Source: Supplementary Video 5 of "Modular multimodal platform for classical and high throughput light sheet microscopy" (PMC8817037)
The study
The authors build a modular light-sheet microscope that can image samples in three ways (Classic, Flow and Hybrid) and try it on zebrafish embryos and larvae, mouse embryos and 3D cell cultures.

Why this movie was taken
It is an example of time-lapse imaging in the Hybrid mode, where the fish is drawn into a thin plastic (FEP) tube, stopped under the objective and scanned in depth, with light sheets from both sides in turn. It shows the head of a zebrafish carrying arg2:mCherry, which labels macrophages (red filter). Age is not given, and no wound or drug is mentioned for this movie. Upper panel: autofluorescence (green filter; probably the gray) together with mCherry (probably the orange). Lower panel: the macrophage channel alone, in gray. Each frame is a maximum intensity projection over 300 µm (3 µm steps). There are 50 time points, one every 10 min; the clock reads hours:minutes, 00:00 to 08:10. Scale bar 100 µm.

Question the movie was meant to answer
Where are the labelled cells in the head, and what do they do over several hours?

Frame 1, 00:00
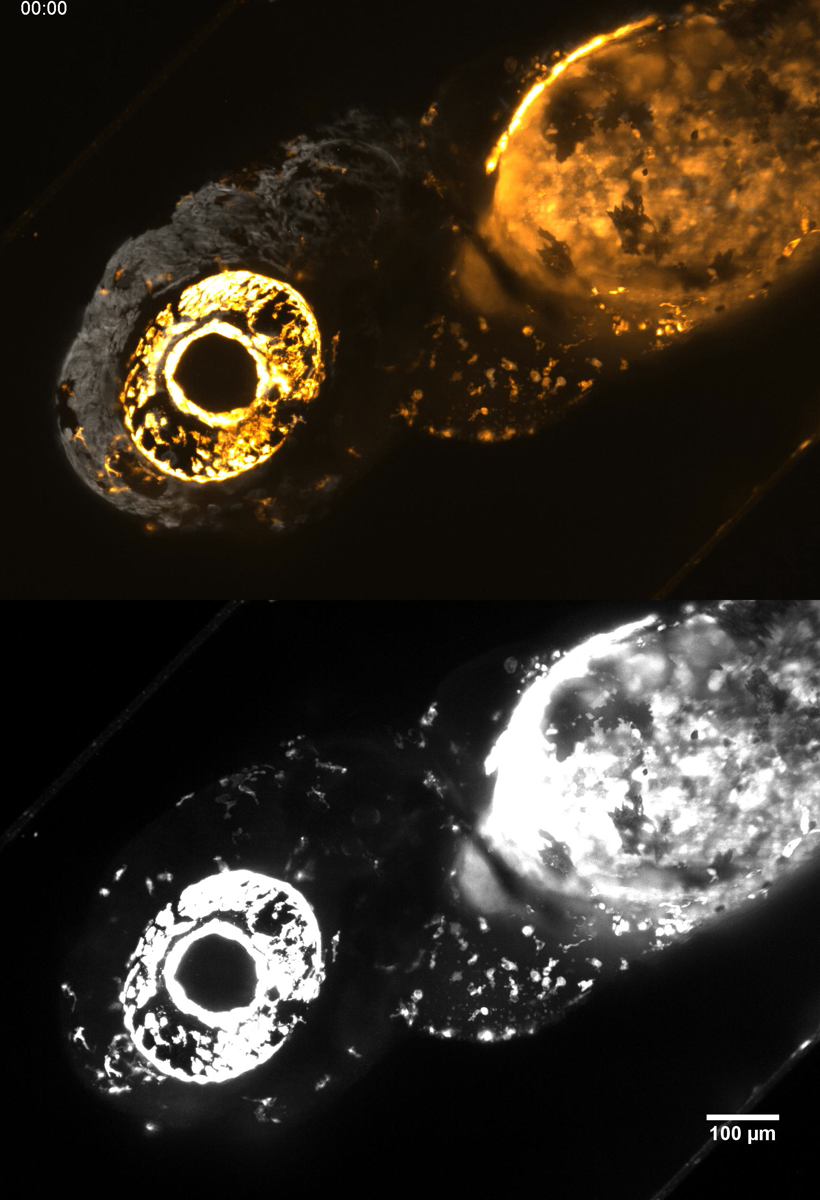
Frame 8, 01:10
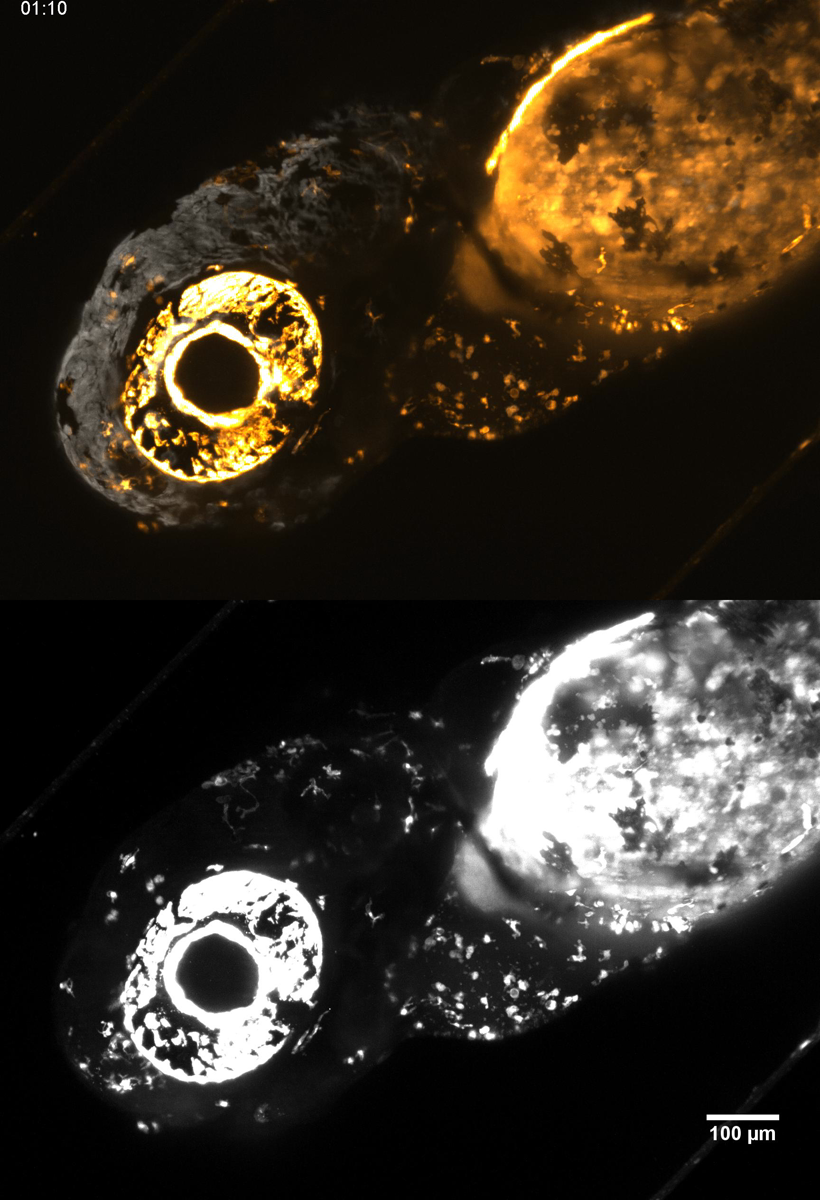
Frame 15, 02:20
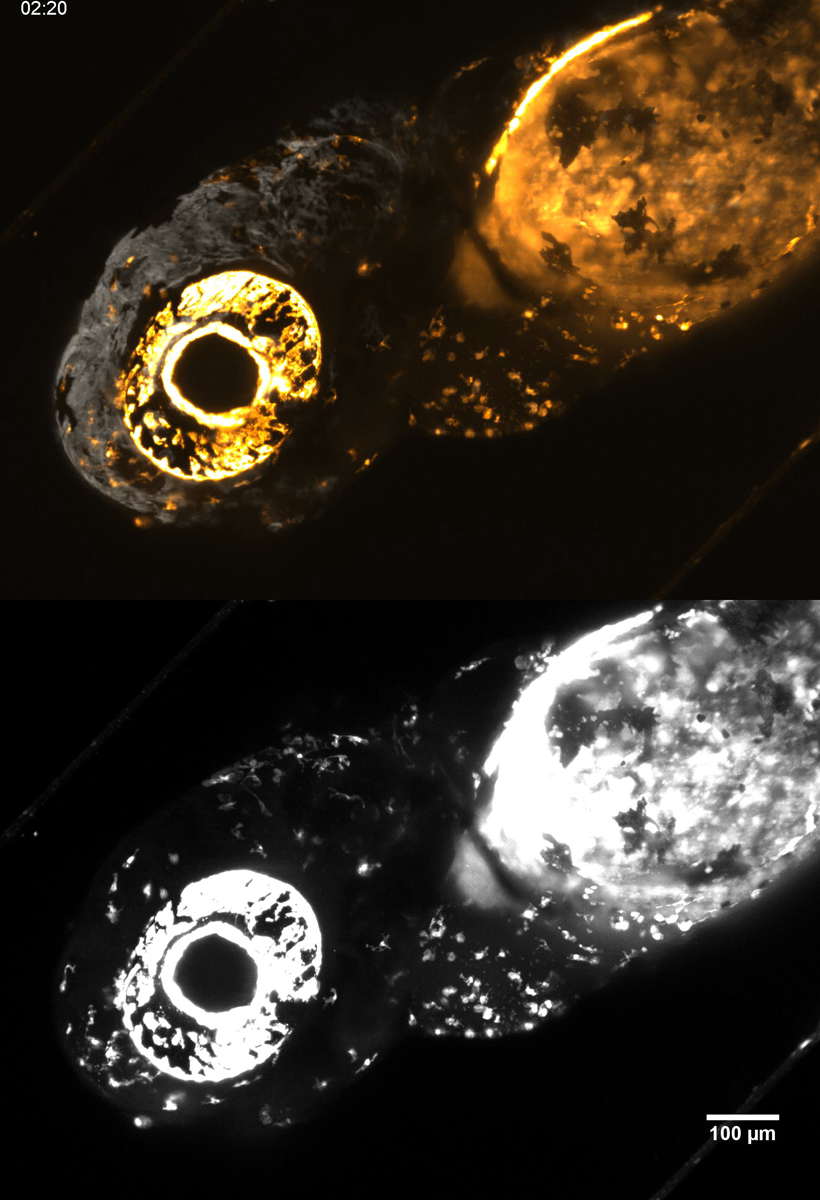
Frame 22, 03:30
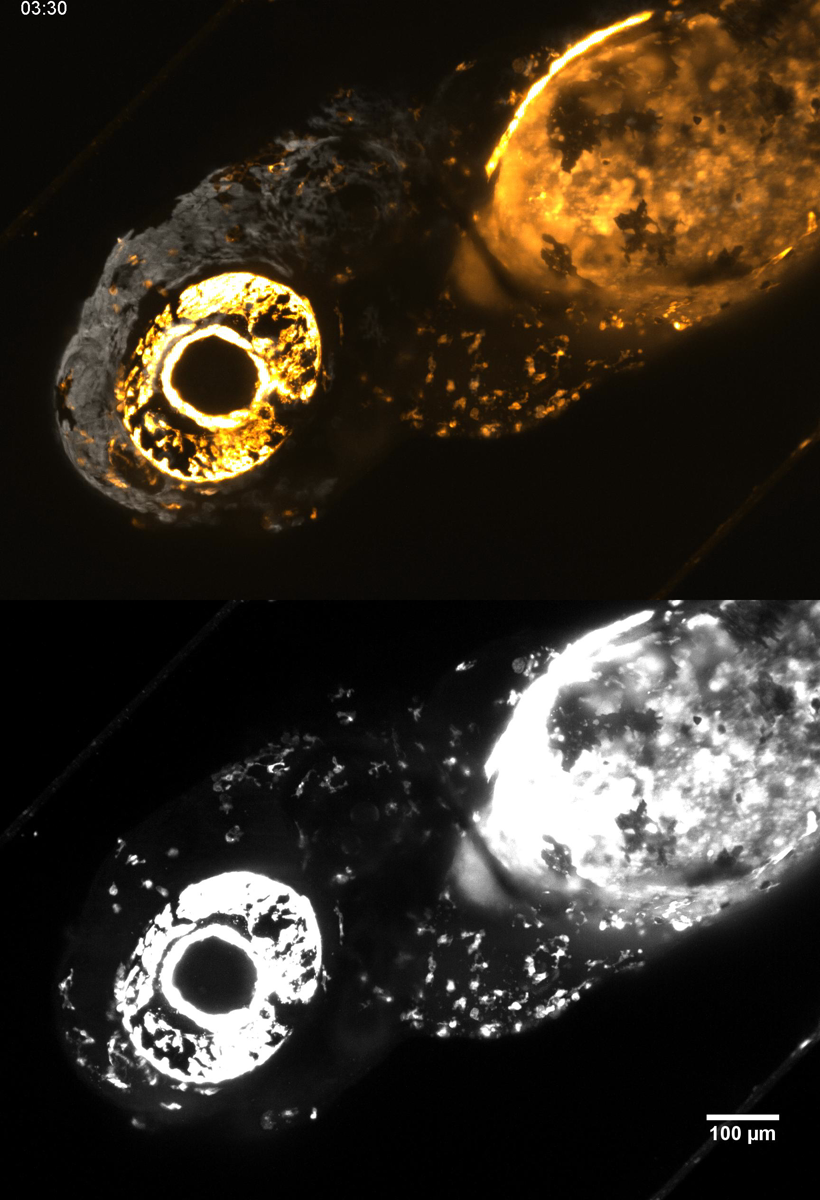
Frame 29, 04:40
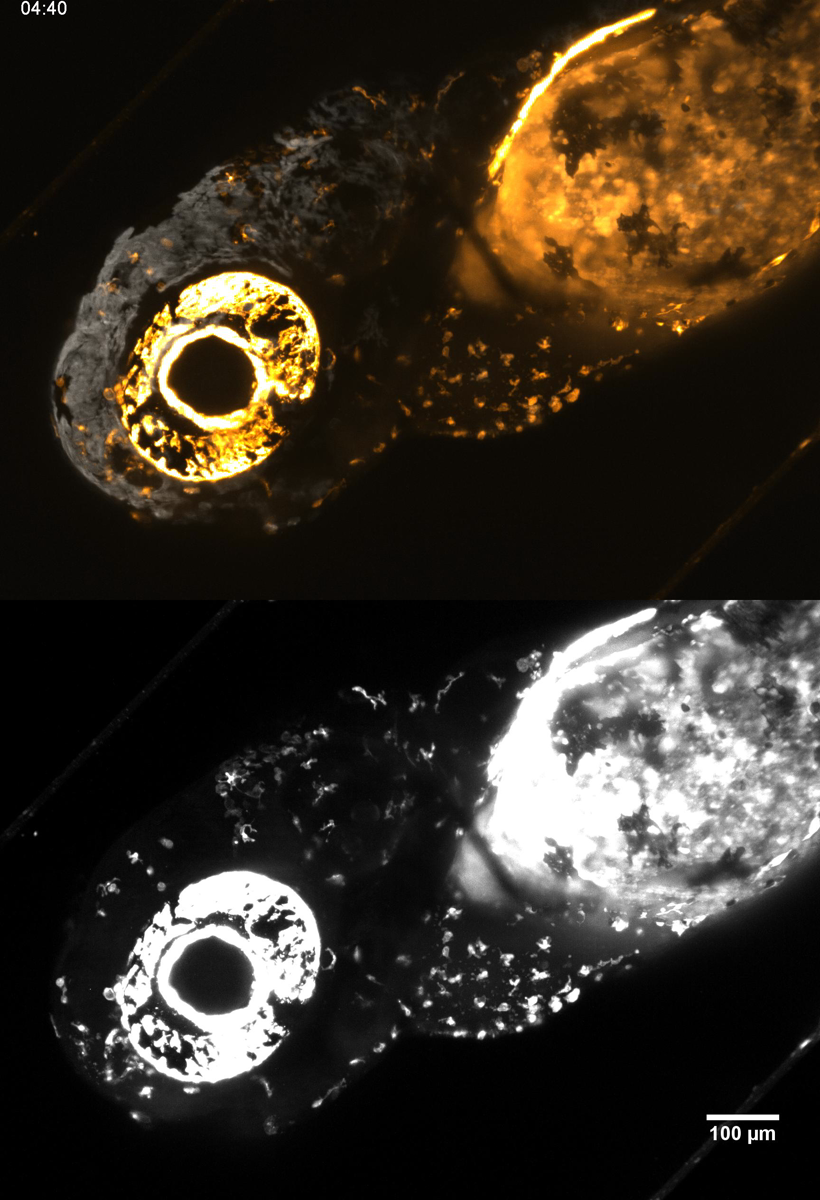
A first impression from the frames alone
Rounded stationary labelled cells are visited one after another by branched cells. Seen, from the scan-by-scan notes: several compact cells stay within a few micrometres for long periods while branched cells drape over them (04:30-04:40), move to the next (by 05:20), or curl round one and withdraw, leaving it intact (07:30-08:00). Serial visits to the same class of target suggest that the stationary cells are recognised, not met by chance. Known: another arg2 line labels skin ionocytes at rest (PMC10163355). Inference: these may be ionocytes or sensory-associated cells inspected by macrophages, resident macrophages greeting travellers, or dying cells tested and not eaten.

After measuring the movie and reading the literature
Roving branched cells linger beside compact labelled cells
In one zebrafish head, two of two followed roving branched cells each lingered on two slow, rounded cells in turn, but the number of cells visited is no more than chance and what the rounded cells are was not tested.

What cannot be tested comes first. There is no second marker to say what the compact cells are, and the movie is a flat projection of 300 µm, so touching is inferred from shape. Recognition of a target class was tested by chance placement and is not supported.

What is seen is this. Two of two followed branched cells each held two compact cells in turn, in front of and above the eye. The first lay on one bright cell for about 40 minutes and sat on another for about an hour. The second wrapped a round cell from 04:10 to 04:50 and then stayed on a further one until about 05:50, leaving the first intact. Both ended at the same cell, so only three different compact cells were held. A late contact below the eye ends with the object turning into a bright ring.

The compact cells are slow, with typical steps of 1 to 3 µm in ten minutes. Counting from frame 6, four of six range over 39 to 71 µm, while two stay within 21 to 23 µm. In the second half all stay within 20 to 31 µm, so the reader's word stationary is fair there. One grows arms of its own.

Placing the compact cells at random under the travellers' paths gives about three to four and a half touched cells, against four observed. Time in contact is high at the tightest radius (p = 0.03), not at wider ones (p = 0.08 and 0.16), and it weakens to about 0.1 when the hand tracks are jittered. Only one traveller of two slows on contact. The count test has limited power. This is a hint of lingering, not evidence for recognition.

My preferred reading, at a little under even odds, is that both shapes are resting and roving states of related leukocytes. Evidence for switching is poor. In the head movie I saw none in six compact cells and two rovers. In the fin movie I first read one event as a branched cell collapsing. Closer views show at least two cells: one lies over a compact cell and a thin one lies nearby afterwards, with one possible rounding later. That event resembles the reader's visits and counts slightly for them. Ionocytes, neutrophils and metaphocytes remain open.

The source paper shows only stills in Fig. 5J and K and reports no such behaviour. The nearest known result is serial contact of leukocytes with transformed skin cells. New here is only that the held cells carry the same label. Fast three-dimensional imaging with two markers and many travellers would decide it.

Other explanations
1. Selective inspection of a recognised class (reader), about 15%. For: 2 of 2 rovers held two compact cells, contact time p = 0.03 at 12 µm, one similar contact in Video 6. Against: target count p = 0.29-0.72; contact time p = 0.08 and 0.16 at wider radii and 0.07-0.10 after track jitter; n = 2.
2. Compact cells are neutrophils or metaphocytes touched by macrophages, about 15%. For: size and shape; sorted neutrophils have more arg2 than sorted macrophages; zebrafish skin has branched and amoeboid mpeg1+ types. Against: those amoeboid cells are highly motile and were seen at about 20 dpf; these are slow.
3. Ionocytes or neuromast cells, about 10%. For: another arg2 line marks skin ionocytes at rest, no macrophage overlap; near-stillness after f21, and S and T range only 21-23 µm from f6. Against: B and D jump, A grows arms. S and the dim objects below the eye are not excluded.
4. Overlap at different depths, about 10%. Visitor follows A's outline f26-30, but a 300 µm projection cannot settle it.
5. Dying cells tested and left, about 5%. B fades and shrinks (peak 246 to 54 by f40), death or sinking away; but A, C and T persist to f50 and A is the wrapped one.

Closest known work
Nearest: PMC3001901 (opened). Leukocytes in zebrafish larvae contact RAS-transformed skin cells, slow near them, then move to another clone; some contacts exceed 2 h. Same: serial contact, lingering, leaving. Differs: targets there are marked oncogenic cells with statistics. Left as new: only that slow cells carrying the same reporter, with no wound mentioned, are held by rovers, in two sequences in one fish.
PMC10163355 (opened): arg2:GFP in ionocytes at rest, no overlap with mpeg1 macrophages. Same gene; different transgene. Bears on identity.
PMC7237208 (opened): branched, largely confined mpeg1+ skin cells and motile amoeboid ones at about 20 dpf. Same: two shapes. Differs: older fish, and mobility by shape is reversed.
PMC13253326 (opened): macrophages sample living cells by contact without killing. Same: target left intact. Differs: uptake measured there, none visible here.
PMC4398973 (abstract only): Drosophila hemocytes repel on collision; opposite to lingering.

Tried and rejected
Branched cell collapsing into a compact one in Video 6 f13-20: withdrawn; closer views show at least two cells, leaving one candidate rounding at f20-21. Solidity of the largest bright part rises from 0.53-0.68 (f10-16) to 0.71-0.87 (f17-23), but this reflects the cells separating too.
'Five of six compact cells move 36-71 µm': narrowed, since it leans on f1-5 identities.
Drift as cause of stillness or motion: registered; C-D separation growing from about 29 to 57 µm is independent of it, but most growth falls before f16.
Surroundings of isolated round blobs: annulus occupancy 0.067 vs 0.026 (30 min), 0.094 vs 0.035 (60 min) at empty spots. It goes the reader's way but is not used: own movement, arms and clustering inflate it.
Autofluorescence: round cells are orange in the upper panel; compression makes the green part unreadable.
Brightening of the lower object as an effect of the visit: one case, box shared.

